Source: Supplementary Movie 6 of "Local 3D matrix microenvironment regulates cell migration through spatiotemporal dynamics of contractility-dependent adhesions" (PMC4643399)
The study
The authors polymerise rat-tail collagen I at different temperatures to make 3D gels of different fibril architecture, embed human foreskin fibroblasts, and track cell-matrix adhesions and cell migration.

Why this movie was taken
It is part of the adhesion tracking in highly reticular (HR) collagen, the fine-meshed gel polymerised at 37 °C (3 mg/ml). No drug treatment is mentioned. One fibroblast expresses EYFP-paxillin, an adhesion protein; the collagen is fluorescently labelled. Images are processed projections of deconvolved Z-stacks. Left panel: paxillin green, collagen red. Middle: paxillin alone, white. Right: paxillin with arrows (vectors) from automated, hand-checked tracking, showing the movement of individual adhesions; red arrows mark adhesions with rapid movement, green the other tracked ones. The red arrows are not the collagen channel. Frames are 30 s apart, 48.5 min in total; the file repeats images (about 99 distinct of 270). No clock or scale bar is visible in the frames supplied.

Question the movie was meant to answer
How do individual adhesions move and how long do they persist as a fibroblast migrates through this type of collagen gel?

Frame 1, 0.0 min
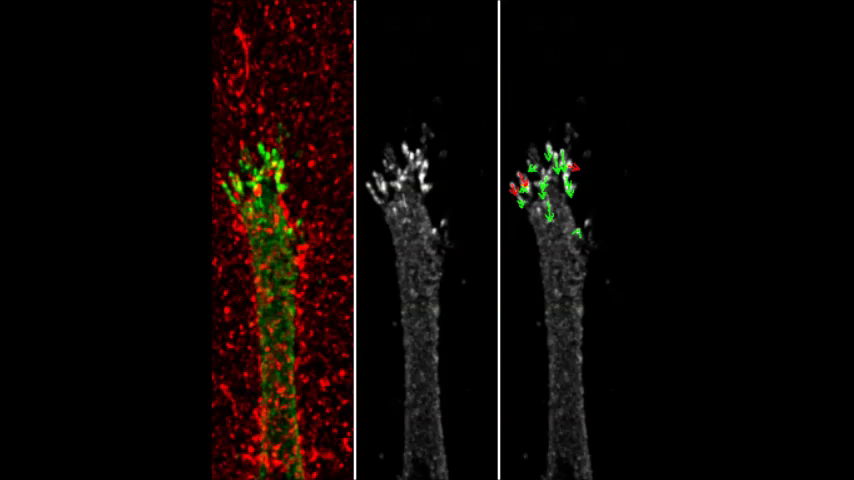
A human foreskin fibroblast is gripping a fine collagen I mesh through a cluster of adhesions at the end of a long, cylindrical extension. At such sites, integrins bind collagen outside the cell and couple, through proteins including paxillin, to actin inside. From work on other fibroblasts, actin polymerisation pushes the edge forward while retrograde flow and myosin II pull adhesions rearward. An adhesion on firm anchorage stays nearly still and transmits traction; one on compliant or weakly held fibrils slides back, drags the fibrils with it, or lets go. Tracking paxillin therefore probes how well this mesh resists the cell's pull, and how long each grip lasts.

Here EYFP-paxillin concentrates in short, elongated adhesions on finger-like projections fanning from the tip, while the shaft carries mostly diffuse, probably cytoplasmic, paxillin plus a few small adhesions on one flank. Most tracked adhesions move back toward the cell body, as expected if contractile force is drawing them in; the few rapid ones lie at the sides of the fan. Collagen appears mainly as small puncta, denser along parts of the shaft, perhaps because the cell has already gathered it. The fan suggests a leading protrusion, but one frame cannot show whether it is advancing, stalled or retracting.

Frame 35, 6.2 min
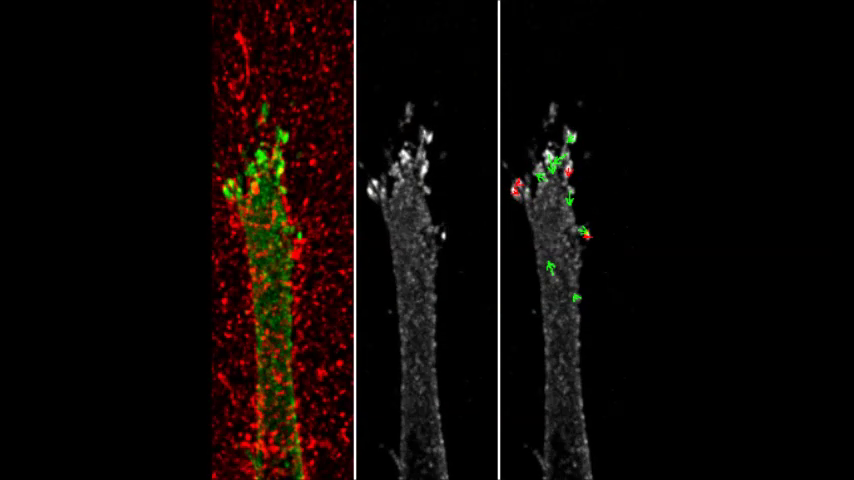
The fibroblast is extending its tip by building new grips ahead of older ones, which supports reading the fan as a leading protrusion. A faint paxillin patch beyond the fan brightened into a compact adhesion by about 3 min and held its place; another appeared further ahead at around 5 min. Paxillin recruitment there probably follows integrin binding to collagen at the ends of thin projections too dim to see.

Behind them, several adhesions at the fan's base faded while diffuse paxillin spread into the gaps between fingers, suggesting that the shaft is filling in as old grips disassemble. The central adhesions slid slightly rearward. The pair on one side lasted the whole interval with little net displacement despite being marked rapid, so they probably jostle around a tether.

The cell is already drawing the mesh in from both ends: the long collagen fibre ahead crept toward it by about a tenth of a shaft width, while collagen beside the shaft moved toward the tip by about a quarter. Opposite directions argue against drift. On the flank, the outer adhesion strengthened as its inner neighbour dimmed.

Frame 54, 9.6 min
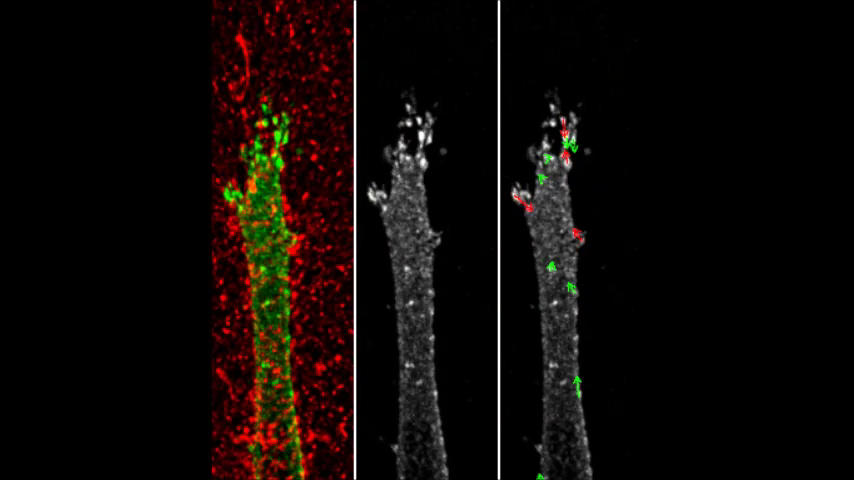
The fibroblast is consolidating its advance: the shaft is moving up into space that thin projections had already gripped. Diffuse paxillin now reaches well into what was the base of the fan, while the adhesion at its forward side stayed nearly in place and new paxillin spots formed beside and beyond it. Such forward grips probably hold the protrusion while actin and cytoplasm fill in behind, as the last interval suggested.

Pull within the extension is not simply rearward. Two rapid adhesions in the forward cluster have opposing vectors, which fits local contraction between anchors. The tracked shaft adhesions point toward the tip, but the collagen beside them moves the same way, so they are probably carried in with the mesh. Small paxillin spots also appeared along the shaft, possibly new grips.

On the flank, the outer adhesion that had strengthened dimmed as its projection shortened, so that grip probably disassembled. The lateral pair on the other side persists, but its latest vector points into the shaft, hinting that its tether may be yielding. The long collagen fibre ahead creeps slightly closer, so the tip's pull reaches beyond its visible grips.

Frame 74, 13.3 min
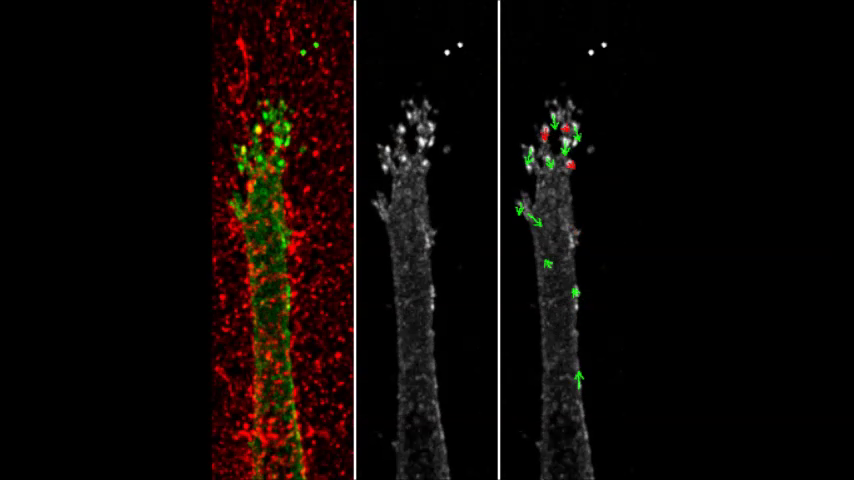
The fibroblast has paused its advance and is pulling on its forward grips. The front of the shaft stays about where it was, the fan's leading edge slips back slightly, and nearly all forward vectors now point toward the cell body. The opposing pair noted earlier has gone, weakening the idea of contraction between anchors there. Retrograde flow with myosin II pull probably now outpaces protrusion.

New paxillin adhesions formed at one side of the fan's base from about 12 min, so grip assembly continues without forward gain. One rapid forward adhesion shifts rearward with an overlapping collagen punctum, and the collagen ahead, including the long fibre, comes in at nearly the same pace. Much of the adhesions' rearward motion is therefore the mesh yielding with them rather than slipping past it. The fibre has now moved about a quarter of a shaft width toward the cell.

The lateral pair has yielded: its bright heads faded early and its projection narrowed and drew rearward. On the opposite flank, the small projection faded while paxillin gathered in streaks along the shaft edge, probably new side grips. The two round spots far ahead appear only in this frame, so I would not count them as adhesions.

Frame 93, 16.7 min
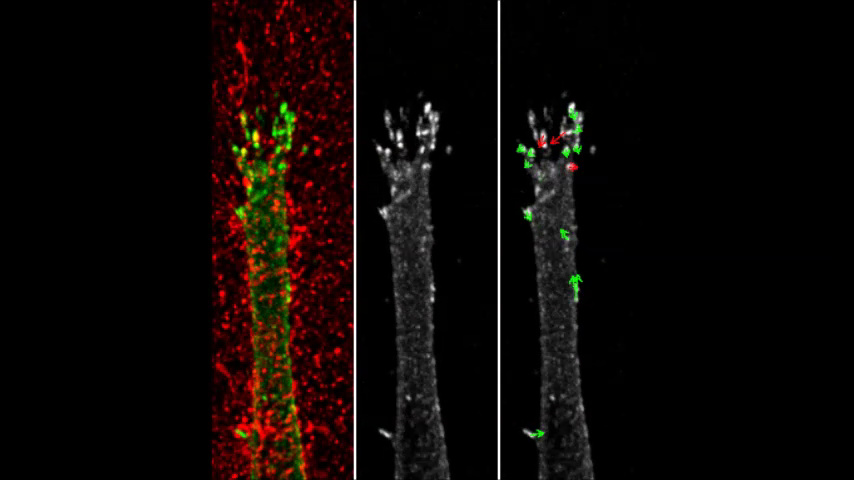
The fibroblast keeps pulling without net advance, but it is remodelling its grips: the fan's middle is clearing while adhesions concentrate along the fingers on either side. The central forward adhesions faded and the side ones sharpened into elongated, bright paxillin plaques, probably because loaded adhesions strengthen while unsupported ones disassemble. On one side a new line of adhesions formed from about 15 min, well ahead of the older grips there, so protrusion continues locally.

The rapid adhesion between them slid rearward with its overlapping collagen punctum, faster than the mesh further ahead was drawn in, which strengthens the earlier suggestion that it drags matrix. The shaft front barely moved, but collagen and adhesions along the shaft went on moving toward the tip together.

The yielding lateral projection has shortened to one compact adhesion against the shaft. Farther back, a side projection formed a bright adhesion near dense collagen and then drew slightly inward, so the shaft also tests grips far behind the tip. Of the flank streaks I called probable new grips, the forward one has faded; the one behind persists, dimmer.

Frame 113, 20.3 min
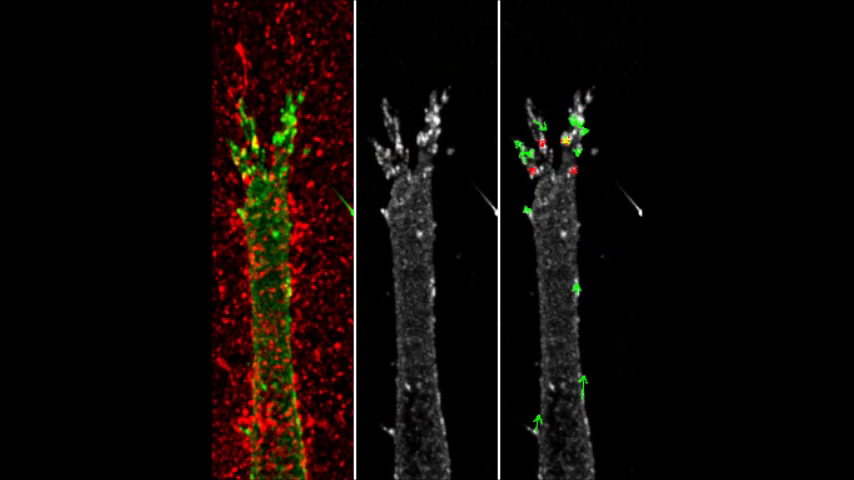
The fibroblast has resumed protruding, now along two separate prongs rather than a fan. Paxillin adhesions extend further out along both, and from about 18 min small new ones form at the outer tip of the lateral prong, ahead of its older grips. Diffuse paxillin thickens that prong's base while the shaft front between the prongs stays back, so cytoplasm probably follows the better-anchored side. The other prong now reaches close to the end of the long collagen fibre. They have approached from both sides, since the fibre keeps creeping toward the cell; contact is uncertain in projection.

Pull continues behind the tips. The inner adhesion of the lateral prong slid rearward and merged into a bright cluster, and its long vectors then gave way to short ones, as if the grip had met resistance. The adhesion overlapping collagen slid back only slightly, so its fibrils may also be tightening.

Far behind, the side projection shortened and its adhesion dimmed, suggesting that this grip is being released. The opposite flank adhesion persists. The streak entering from the side appears only in the last frame, so I leave it uninterpreted.

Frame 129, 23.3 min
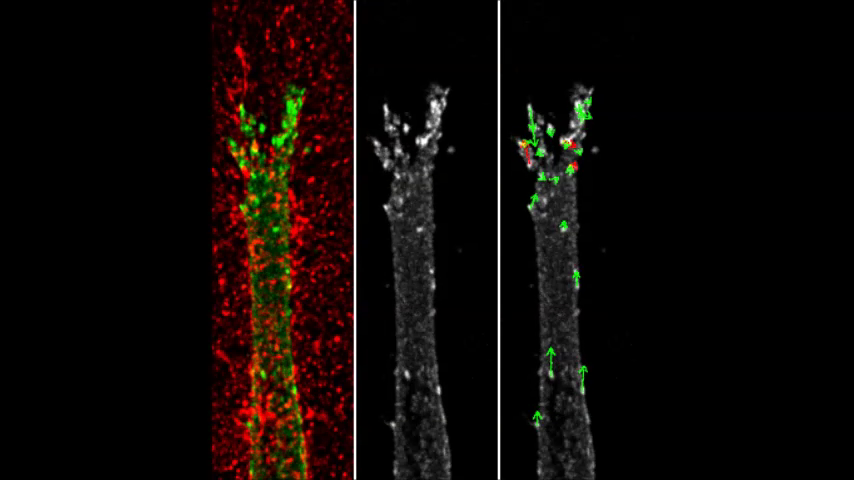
The fibroblast is committing to the better-anchored lateral prong while the other loses its grip. The lateral prong's tip widens at the end of the interval, sprouting small paxillin projections, and its bright inner adhesions stay almost in place despite rapid-movement marks. The other prong breaks up: its continuous line of paxillin separates into isolated spots from about 21.8 min, its tip draws back, and its tracked adhesions point rearward. The adhesion overlapping collagen also dims and slips back. The long fibre beyond is drawn slightly toward the cell over the same minutes, so some pull still reaches it, by attachment or through the mesh.

Between the prongs, the shaft front edges forward and the notch there fills in. Farther back, several shaft adhesions, including the deep interior one, shift visibly toward the tip, and the rear side projection shortens further. Collagen beside the shaft moves with them, faster than before. Contraction against the forward grips is probably drawing the shaft forward, with side adhesions holding their collagen and carrying it along; this supports the earlier contraction-between-anchors idea at the scale of the whole extension.

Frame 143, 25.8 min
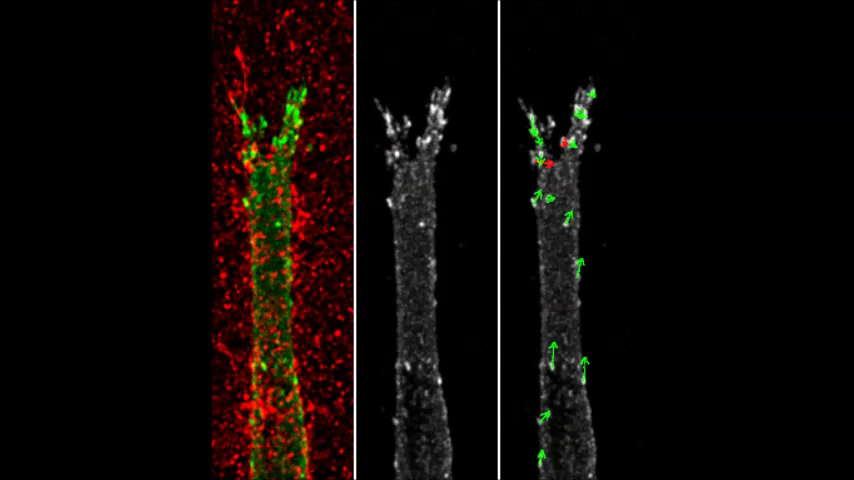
The fibroblast is still drawing its shaft forward against the lateral prong while probing again on the other side. The lateral prong's bright inner adhesions nearly hold position, its tip extends slender paxillin-rich projections, and the shaft front creeps forward. Shaft adhesions all shift toward the tip, those far back by more than those near the front, so the extension is probably shortening by actomyosin contraction.

Collagen beside the shaft shifts forward with them by a similar distance, while the long fibre ahead creeps the other way, toward the cell. The side grips are therefore largely fixed to local matrix and carry it with them, and the mesh converges on the tip region from both ends.

The other prong has not been abandoned: its spots reconnect into a line and, by 25.8 min, a thin tip reaches out beside a collagen strand, though its tracked adhesions still point rearward. The neighbouring finger thinned by about 24.5 min, then collapsed to a compact cluster against the shaft, its rapid adhesion moving inward, so that grip has probably released.

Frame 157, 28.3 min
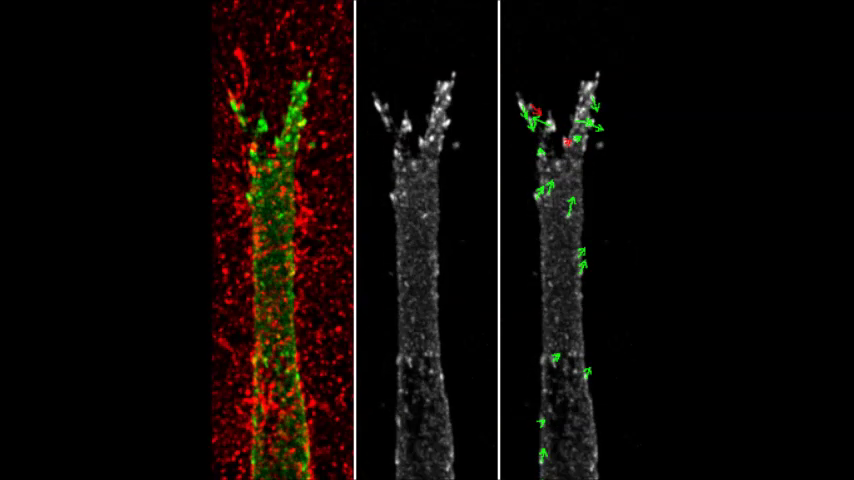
The fibroblast is extending its lateral prong while the pull on the shaft eases. A small paxillin spot forms ahead of that prong's old tip by about 27.4 min and persists, so new grips still assemble there. The bright inner adhesions behind it break into smaller, more even spots, probably as early grips turn over and load spreads along the prong.

Shaft adhesions still creep toward the tip, but the long forward vectors far back shorten from about 27.4 min. Collagen beside the rear shaft slows at about the same time and the long fibre ahead stops creeping toward the cell. Slowing at both ends fits weaker contraction better than greater resistance at the rear alone. The deep interior adhesion fades by 28.3 min, apparently disassembling after being carried forward.

The other prong keeps its outer line of adhesions, but its paxillin thins near the base, and the collapsed cluster there becomes smaller and shifts slightly forward with the shaft. Between the prongs, the adhesion I had described as dimming and slipping back becomes a brighter, compact plaque with a thin forward point, so that grip has been renewed or reinforced rather than lost.

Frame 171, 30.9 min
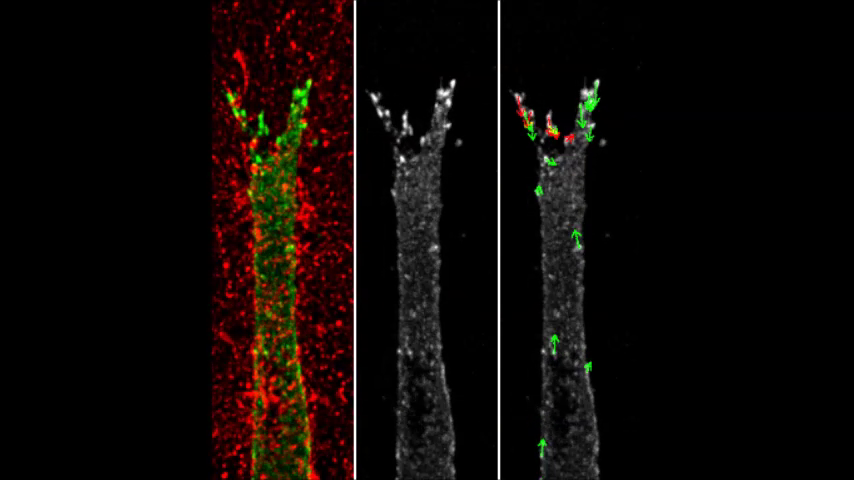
The fibroblast is contracting again along the extension: grips on both prongs move rearward while shaft adhesions continue toward the tip. Opposed motion like this fits actomyosin shortening the segment between them. Forward vectors along the shaft lengthen from about 29.2 min, and collagen beside it speeds up again, so the easing I described last time was brief.

The lateral prong slips back slightly, and its paxillin redistributes: spots through its base and middle fade to a diffuse signal, while a few at the tip stay bright. Its older grips are probably disassembling, leaving the load on the outermost ones.

The other prong keeps its reach but separates into spots, with more adhesions there now marked rapid. The plaque between the prongs stretches into an elongated adhesion with rapid rearward vectors, suggesting tension on a yielding anchor. The long collagen fibre resumes its creep toward the cell, but more slowly than the prong's rapid adhesions move rearward, so those grips slip past the mesh as well as pulling it.

On the mid-shaft flank, a paxillin cluster already present brightens from about 29.6 min while moving forward with the collagen there, so paxillin can accumulate in a grip that moves with its matrix. The interior adhesion nearer the front fades.

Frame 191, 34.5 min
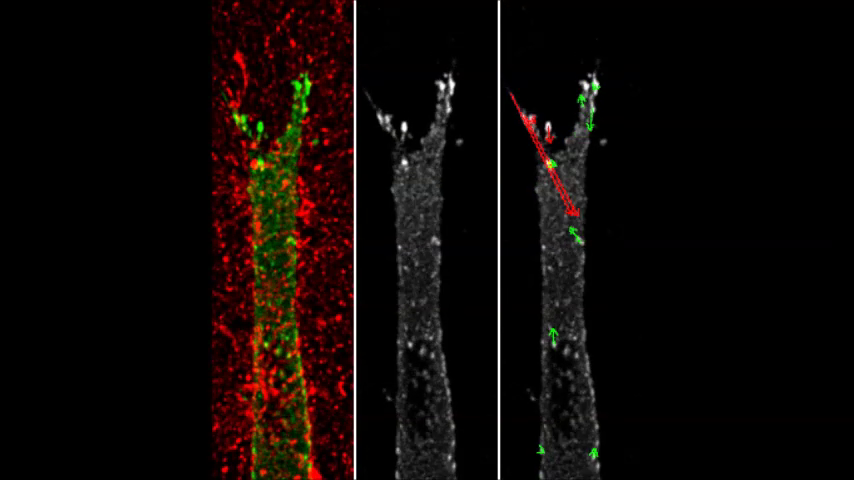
The fibroblast is shifting its hold further onto the lateral prong as the other prong gives way. On the weaker prong, the outer adhesions slide rearward into a compact cluster, leaving only a thin paxillin strand ahead. They move several times faster than the collagen ahead, so these grips are slipping past the mesh, probably as outer integrin-collagen links fail under myosin pull. The very long vectors from about 34.0 min run across the shaft, far beyond any shift of the paxillin itself, so they are probably linking errors rather than sudden retraction. The near end of the long collagen fibre curves toward this cluster, while its creep toward the cell slows almost to a stop; local bending is possible, but projection leaves it uncertain.

The lateral prong has stopped slipping. A faint projection reaches ahead of it from about 32.2 min, its inner tip adhesion edges forward, and diffuse paxillin fills its base.

The plaque between the prongs shortens into a bright, rounder adhesion. Behind it, an adhesion at the shaft front brightens beside collagen and nearly holds its place, possibly taking over load. Mid-shaft adhesions still creep toward the tip.

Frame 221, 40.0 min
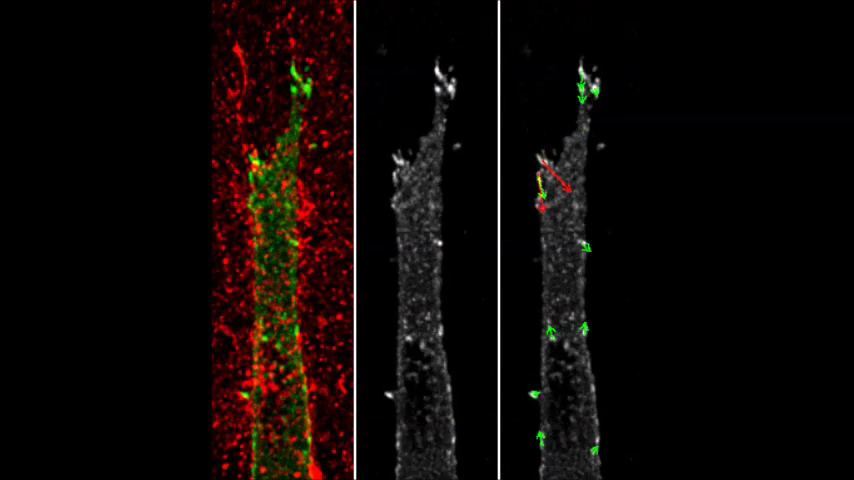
The fibroblast has withdrawn its weaker prong and now advances on the lateral one. The outer paxillin strand vanished by 35.4 min, but the cluster behind it slid back over several minutes, reached the shaft front around 37-38 min and ended as elongated adhesions pressed against the shaft edge. This looks like serial slipping, probably with integrin-collagen links breaking and reforming. The long fibre reverses from about 36 min and moves away from the cell by roughly a sixth of a shaft width, which fits elastic recoil of matrix that the prong had been pulling.

On the lateral prong, the bright tip adhesions hold, and from about 39 min new paxillin adhesions form ahead of them. Its inner adhesion fades while sliding rearward and the neck thins, so the outermost grips probably carry more of the load.

Along the shaft, adhesions and neighbouring collagen almost stop moving forward, as expected if losing one set of forward grips relaxed the contraction. The mid-shaft flank adhesion becomes compact and bright. Far behind, a side projection rebuilds a bright adhesion beside the same dense collagen it had held at 15-22 min, so the fibroblast renews side grips while only one prong leads.

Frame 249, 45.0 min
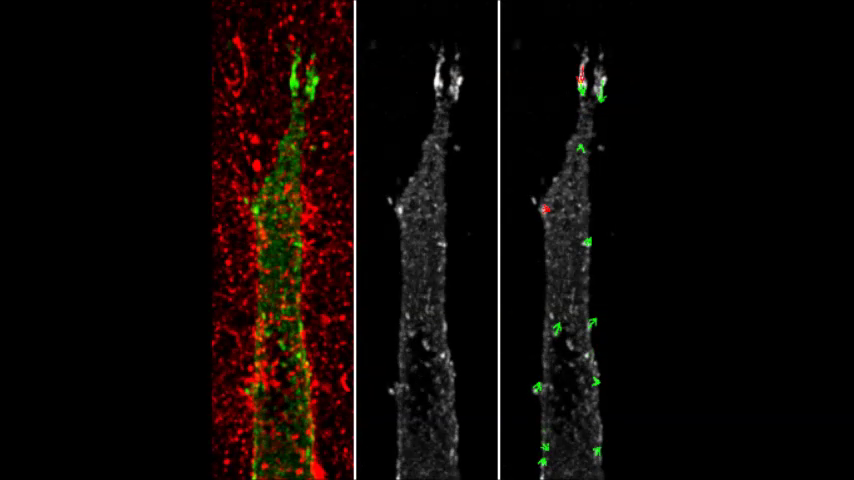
The fibroblast now pulls through the lateral prong alone, and its shaft realigns behind it. Two parallel tracks of paxillin lengthen at that tip from about 43 min, adding thin forward extensions while the bright adhesions behind nearly hold place. Their short vectors still point rearward, so new grip probably forms at the front as myosin pull loads the older ones.

The withdrawn prong's remnants keep slipping: its adhesions slide along the shaft shoulder and end as one compact, bright cluster, leaving a smooth taper. A pair of paxillin spots stays briefly outside the edge, perhaps on lagging retraction fibres, then draws in to one. The long collagen fibre curls and shifts further from the cell, strengthening the recoil idea, while collagen ahead of the lateral prong still edges toward it.

The shaft shifts sideways toward the lateral prong, as expected if opposing tension was lost. The collagen beside it and the mid-shaft flank adhesion end up shifted by a similar small amount, so cell and surrounding mesh realign together. The rear side projection's rebuilt adhesion dims from about 41.6 min, so that grip was brief, while new paxillin spots brighten on the opposite flank.

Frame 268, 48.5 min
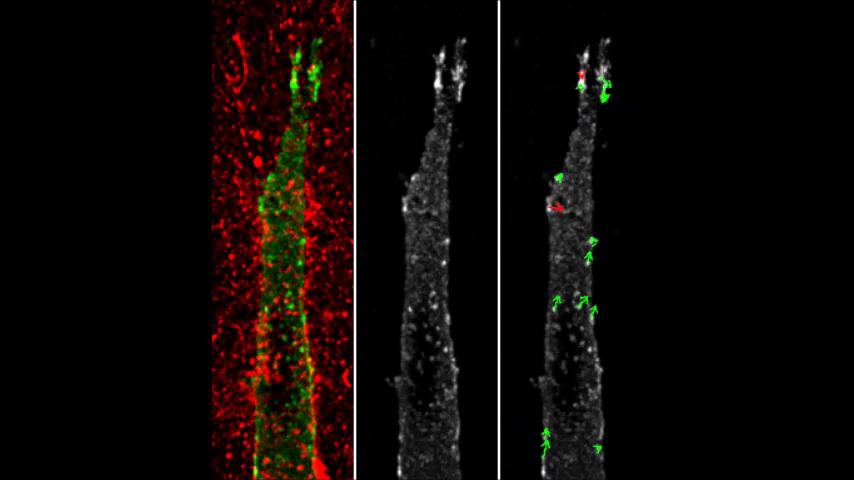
The fibroblast ends the movie still extending through the lateral prong and drawing its shaft up behind it. One of the two tip tracks lengthens forward, ending in a small new paxillin spot, while the other splits into a forward adhesion and a persistent bright one behind, so grip turns over within each track. Diffuse paxillin fills more of the neck and the shaft front creeps forward, as if cytoplasm were following the anchored tip.

Shaft adhesions again shift toward the tip, with longer forward vectors far back from about 46 min. The collagen beside them moves again too, after several nearly still minutes, so contraction has probably picked up after the lull. The withdrawn prong's remnant stretches along the shoulder as it is drawn inward, its outlying spots vanish, and from about 47.4 min another adhesion brightens just ahead.

The mid-shaft flank adhesion condenses at its outer end and keeps step with the collagen beside it, consistent with firm attachment to a mesh that itself moves, and a new grip brightens behind it. The rear side projection's adhesion shifts forward and fades.

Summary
The fibroblast extends by gripping collagen through integrin adhesions, marked here by paxillin, then drawing its cylindrical shaft up behind them. Actin polymerisation probably builds the projections and myosin II loads the grips, though neither is labelled. Up to about 9.6 min, the cell added adhesions ahead of the fan and cytoplasm filled in behind. By 13.3 min advance paused and forward grips moved rearward. The fan's middle cleared by 16.7 min, and from about 18 min two prongs extended. Each lost and regained grip until the weaker one slipped back at 34.5–40 min. The lateral prong held, added adhesions from about 39 min, and led to the end, splitting into two paxillin tracks. Overall, the tip advanced roughly two to two and a half shaft widths.

Throughout, the cell hauled its matrix in from both ends. The long fibre ahead crept about 0.6 shaft widths toward the cell by about 35 min, while collagen beside the rear shaft moved about 1.5 widths toward the tip. As the weaker prong let go, the shaft collagen nearly stopped and the fibre recoiled, losing more than two thirds of its displacement by the end.

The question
Partly answered. Prong adhesions mostly hold or move rearward; along the shaft they mostly move toward the tip. Much of this is the mesh moving with the grips: shaft adhesions travel about as far as the collagen beside them, so they are nearly stationary relative to their matrix. At the tip, adhesions move rearward at about the pace of the collagen ahead (9.6–13.3 min) or several times faster where grip is failing (31–40 min). That failing prong fits the authors' companion Movie 7, which shows the same cell and is described as an adhesion retracting away from weakly coupled collagen.

Persistence varies widely. The rear side grip stayed bright for about eight minutes, then rebuilt beside the same collagen; the early lateral pair lasted over ten minutes; a paxillin cluster on the mid-shaft flank can be traced through nearly the whole movie, although spots within it come and go. Clusters merge and split, and several tracks are cut off by the movie's limits. The longest vectors near 34.5 min are probably linking errors. One cell without a scale bar cannot give representative speeds.

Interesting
A paxillin-poor interior zone moves from the rear edge of view to mid-shaft (13.3, 25.8, 34.5, 48.5 min). From about 17 min it outpaces the collagen beside it, and it keeps advancing after 35 min when that collagen nearly stops, so it moves through the shaft rather than being carried with the mesh. It may be the nucleus or an organelle-rich region; its identity is a guess. Some interior "adhesions" beside it could be cytoplasmic puncta. Nuclear and membrane labels with unprojected stacks would test this.

The converging matrix is not stage drift, since collagen ahead and collagen behind move in opposite directions. Pseudopods of other fibroblasts also pull collagen fibres toward the cell body [PMC2764386]. Myosin inhibition would test whether contraction drives it here, and distant beads would show how far it reaches.

Loss of one prong precedes faster extension of the other, roughly doubling its rate, which suggests competition for tension or protrusive machinery. One event makes this tentative; laser-cutting one prong while imaging actin and myosin would test it.

